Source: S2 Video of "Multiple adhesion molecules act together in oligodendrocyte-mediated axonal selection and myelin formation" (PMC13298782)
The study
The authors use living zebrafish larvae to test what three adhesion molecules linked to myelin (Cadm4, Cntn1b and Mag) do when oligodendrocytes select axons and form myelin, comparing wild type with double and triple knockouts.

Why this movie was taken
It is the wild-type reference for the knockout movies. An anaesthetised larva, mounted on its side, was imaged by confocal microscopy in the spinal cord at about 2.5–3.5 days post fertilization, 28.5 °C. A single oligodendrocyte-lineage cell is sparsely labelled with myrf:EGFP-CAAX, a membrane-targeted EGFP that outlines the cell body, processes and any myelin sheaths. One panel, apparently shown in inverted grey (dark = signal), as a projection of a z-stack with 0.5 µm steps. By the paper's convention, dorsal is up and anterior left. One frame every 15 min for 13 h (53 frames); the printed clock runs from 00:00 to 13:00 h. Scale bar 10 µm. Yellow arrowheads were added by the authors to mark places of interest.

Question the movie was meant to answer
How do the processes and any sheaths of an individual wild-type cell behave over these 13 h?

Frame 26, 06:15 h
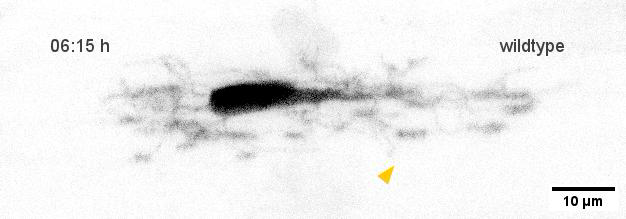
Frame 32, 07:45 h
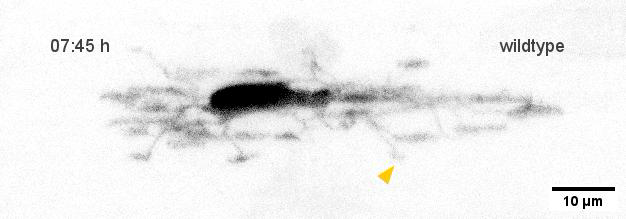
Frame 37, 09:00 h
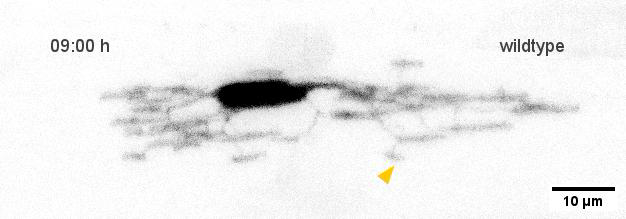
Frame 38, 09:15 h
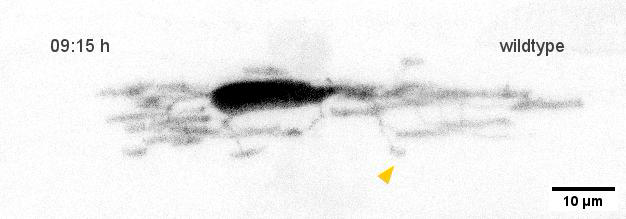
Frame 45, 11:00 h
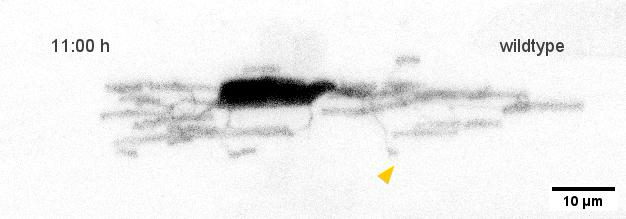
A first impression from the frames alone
One strip forms from two patches and appears linked to both poles of the soma. At 06:15 two separate patches lie in line beneath the soma. By about 08:30 they look like one strip. A thin process from the posterior side reaches its posterior end, and an anterior stalk meets or crosses it nearer the other end; both routes are still visible late in the movie. A sheath usually has one connecting process, so two contacts from one cell may have met on one axon and joined while keeping both links. The dense posterior end at 07:45 and 09:15, and a slightly stepped outline around 10:15–10:45, fit overlap or later smoothing of a junction. The anterior stalk also continues to the lower foot, so it may only pass over the strip.

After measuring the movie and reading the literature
Apparent sheath fusion looks like side-by-side overlap
In one wild-type cell, what looks like two myelin patches fusing into one doubly connected strip is more likely two short sheaths lying side by side where they meet, although a flattened image without a nerve-fibre label cannot prove it.

An oligodendrocyte normally builds each myelin sheath at the end of one process. The first reader saw two patches beneath the cell body become one strip apparently held by processes from both poles, and asked whether two sheaths had fused. The decisive tests, a z-stack, an axon label or electron microscopy, are not available, so axon identity and membrane continuity stay untested. Everything below concerns one event in one cell.

The approach is real. At 06:15 two patches lie in line with an empty gap, which stays mostly empty to 08:15 and is about half filled at 08:30. A posterior process reaches the posterior end and an anterior stalk meets or crosses the strip; both persist.

The strip is probably not single. At 09:00 the two pieces sit at different heights. In the meeting zone two lanes are resolved in 13 of 15 frames from 09:30 and in none of the nine before, while control windows on the same strip and the foot below give 0 to 2 of 15. A simulated single broad band gave 1 false call in 574. The doubled zone then spreads posteriorly (0 of 9, 1 of 4, then 7 of 11 frames) while the lower lane's posterior end stays put. Ends that had fused would have no reason to do this. The second link is also doubtful: in the two clearest frames the anterior stalk lines up across the strip and runs on to the lower foot, though in two others it is bent, and it could branch.

Some results go against me. Lanes are resolved in only about half the frames just beside the main window. Signal in the shared stretch is below the sum of the two parts in all 15 frames; a maximum projection would do this, so brightness does not decide. The other wild-type cell (S6) shows a similar approach of two patches with a stalk each, but lanes are not resolved there (3 of 28 fits). The lane result therefore stands on one cell. Mutant movies were screened only by eye.

I read this as two sheaths (about 82%), probably on neighbouring axons (about 65%, inferred from the lateral offset). The nearest known case is overgrowth on one axon in adhesion mutants (PMC6805957), rare in this paper's wild type at 8 dpf (S3 Fig E). True fusion is about 10%.

The paper shows this cell in Fig 2G without comment. Nothing new is established: the apparent fusion is best treated as overlap in a projection. The authors counted sheaths on 3D volumes, which should reduce this problem.

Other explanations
1. Two sheaths overlapping on ONE axon, ~17%. For: PMC6805957 reports focal thickening and brightening for double sheaths. Against: lateral lanes; multi-myelin near zero in wild type at 8 dpf (S3 Fig E), a later stage than this movie. Untested here.
2. True fusion into one sheath that keeps two processes, ~10%. For: abrupt gap closure at 08:15-08:30, both processes persist, smooth late outline, S6 approach similar without resolved lanes. Against: step, lanes and spreading overlap in this cell.
3. One wide hollow sheath seen as two rails, ~8%. For: a simulated 1.3-1.6 µm tube has width 9.8-11.8 px and a central dip. Against: the lanes begin where the patches met, the upper lane is weaker in 12/13 two-lane frames, the anterior half stays narrow.
4. Movement during the stack: unlikely; the foot is two-lane in only 1 of 30 fits in the same frames.
5. The anterior stalk branches into the strip: not excluded. It would then be that sheath's ordinary single process.

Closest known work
Nearest: PMC6805957 (opened, keyword passages): sheaths growing over or into neighbours in adhesion mutants, with thickened, about two-fold bright stretches, confirmed by two-colour labelling and EM. Same: focal thickening. Differs: mutants and one axon; here wild type, lateral lanes, sub-additive signal, no confirmation. What is left as new: nothing established; only an unresolved side-by-side meeting of two sheaths of one cell.
PMC13676743 (opened, passages): one rat oligodendrocyte makes two internodes on one axon through two processes; no joining in the passages read.
PMC10198724 (opened, passages): zebrafish oligodendrocytes re-ensheath the same axon domain, sometimes more than one domain per axon; no joining in the passages read.
PMC7523326 (opened, passages): neighbouring sheaths treated as possible growth barriers; no joining in the passages read.

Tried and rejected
A check scale reading (text label), replaced in a check. A check upper-lane spans (contaminated by the posterior stalk). A check 'right' sheath control (unstable). My first claim that signal in the overlap is near-additive: dropped after a check. My first claim that S6 repeats the two lanes: dropped after a check. Seven literature searches found no report of nascent sheaths fusing into a doubly connected one; limited to titles and abstracts of openly licensed papers.

